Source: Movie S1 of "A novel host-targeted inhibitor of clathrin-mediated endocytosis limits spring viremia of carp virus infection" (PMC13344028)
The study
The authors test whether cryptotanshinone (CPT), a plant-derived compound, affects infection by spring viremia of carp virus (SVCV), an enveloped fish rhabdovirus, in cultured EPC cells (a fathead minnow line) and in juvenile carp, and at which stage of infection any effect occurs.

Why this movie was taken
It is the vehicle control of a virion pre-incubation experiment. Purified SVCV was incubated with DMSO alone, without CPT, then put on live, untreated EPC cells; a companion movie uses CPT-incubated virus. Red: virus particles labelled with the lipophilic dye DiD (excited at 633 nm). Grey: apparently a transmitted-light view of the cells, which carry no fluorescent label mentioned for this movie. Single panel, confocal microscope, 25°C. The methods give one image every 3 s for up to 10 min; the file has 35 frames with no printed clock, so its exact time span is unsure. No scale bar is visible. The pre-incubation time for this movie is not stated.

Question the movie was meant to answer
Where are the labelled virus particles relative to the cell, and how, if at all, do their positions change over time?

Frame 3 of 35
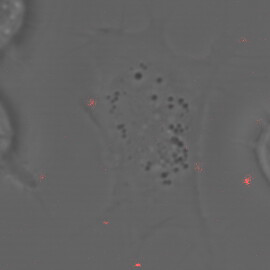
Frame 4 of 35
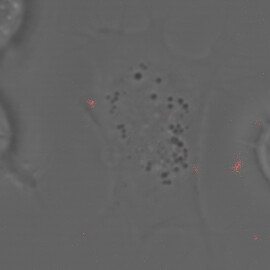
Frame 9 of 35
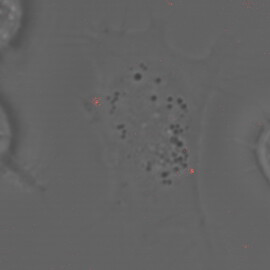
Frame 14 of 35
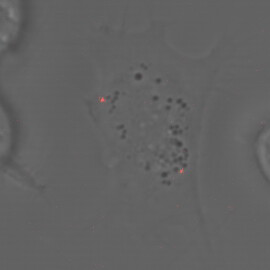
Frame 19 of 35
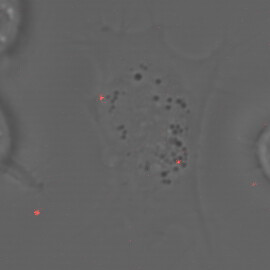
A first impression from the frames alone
Both held particles leave opposite margins within nearly the same few images. Frames: both particles keep roughly to their margins through frame 7. Both then move inward over about frames 8-12 and end their main inward run by about frame 13. They move in opposite directions while granules and the granule-side margin barely move, so stage drift cannot explain it. The notes report both shifts but not their shared onset. Independent endocytic events need not be synchronised. Inference: a cell-wide change, such as a pulse of cortical contraction or centripetal surface flow, could carry surface-bound virus inward on both sides at once. Coincidence is a serious alternative with only two particles.

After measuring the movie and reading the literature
Two viruses start moving inward almost together
In one cell, one pair of virus particles on opposite sides began moving inward within about one image of each other, but no cell-wide squeeze could be detected and one pair cannot rule out chance.

The decisive tests cannot be run here: there is one pair of particles, in one cell, with no actin, membrane or clathrin marker and no inhibitor. What follows is limited to that pair.

Two labelled SVCV particles sit on opposite sides of an EPC cell. Their inward runs do start nearly together: frame 6.75-7.5 on the left and 7.5-8.0 on the right, depending on the fit window. Granules and the right margin move by less than a pixel over frames 1-13, while the particles approach by 21 px, so drift is not the cause.

The match is limited to the start. The left run ends near frame 10.5 and the right near 13; they come into focus at different times, and later the right one goes back outward while the left stays. Random onsets fall within one frame in 7% of draws, and circular shifts rank the observed correlation 3rd to 5th of 34. The pair was also chosen because it looked synchronous. Chance is adequate, although the smoothed correlation of 0.54-0.72 leaves some room for a link.

I looked for a cell-wide pulse. Granule strain is slightly negative at frames 7-13 but not different from zero, and similarly negative in every other window; an added 2% contraction is clearly detected, 1% barely. With particles masked, neither margin shows an activity peak at the run (10th and 19th of 30 windows). Relative to background, the right band and granules rank 6th and 5th, a weak contrary hint; a 1-px right-band shift would be seen, 0.2 px would not. So a pulse is unsupported, not excluded. On the left, a margin fold drifts inward and is reshaped during the run, but the particle outpaces it and ignores a second fold. Local, separate causes are my inference.

Of three other movies, only S4 has two separated tracked particles: one moves inward about 20 px, the other hardly moves. That cell was CPT-pretreated, so the comparison is weak.

Fig 3G plots the right particle and leaves the left untraced, although the overview shows both. The passages read do not discuss joint timing. Inward movement of single viruses is well known; the nearest opened case is rabies virus, with actin-flow transport shown for HPV-16 and reviewed.

Verdict: a real near-coincidence, 1 pair of 1 in this movie; the cell-wide cause is unsupported, and ordinary inward movement plus chance is likeliest.

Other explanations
1. Cell-wide cortical or surface-flow pulse (about 12%). For: near-shared onset, opposite directions, the weak contrary measurements listed above. Against: no significant granule strain; an added 2% contraction is detected clearly, 1% only just and 0.5% not; right margin steady; no margin activity peak; L ignores the second fold. A thin cortex flow that leaves granules and margins still would be missed.
2. Focus or axial change (about 5%). For: both spots sharpen early and granule contrast falls slowly. Against: sharpening at f5 and f10-11; no step in contrast or brightness at f8-12; focus would not move spots 10-15 px in opposite directions.
3. Identity swap with a free particle, mainly R (about 3%). For: R is dim and jumps at f3-5; a second spot lies nearby at f10. Against: R is continuous through f8-13.
4. Stage drift or splicing (<1%): granules steady, frame differences smooth.

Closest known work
Nearest opened: PMC4493577 (matched passages), rabies virus, also a rhabdovirus: particles move inward along filopodia or by filopodial retraction before clathrin-mediated entry. Same: single particles moving inward. Differs: Vero cells with labelled membrane; joint timing on opposite margins not mentioned in the passages read. What is left as new: only one unreplicated coincidence of onset.
PMC13344028 (source; opened): right particle's track plotted; left run and joint timing not.
PMC2518865 (opened, matched passages): HPV-16 moves with actin retrograde flow, 2.2 µm/min; particles on one protrusion share a speed and blebbistatin stops them. Differs: one protrusion, not opposite margins.
PMC2777510 (review; opened, matched passages): drift with retrograde flow is common to many viruses.
PMC12849310 (opened, matched passages): in Dictyostelium, rearward surface waves do not carry attached beads, so a moving fold need not carry a particle.
PMC6256031 (opened, matched passages): fish reovirus moves slowly at the actin-rich edge, then faster.
PMC5299216 (search result only): bead carried rearward on a lamellipodium.

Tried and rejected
Drift: region registration; the large late values for the left cell and left margin are registration failures and unused.
Contraction: per-granule strain with added 0.5, 1 and 2%; the method under-reads the 2% case and the 1% detection is marginal.
Margin pulse: unmasked replaced by masked activity with added 0.2, 0.5 and 1 px shifts; 0.5 px gives only 0.421 against 0.395.
Synchrony: raw and smoothed correlation, lag scan, circular shifts.
Persistent red spot on granules (about 186,148): not used as an unmoving control, may not be virus.
Other movies: tracks in S2, S3, S4, S4 pair again; faint late S3 track not relied on.

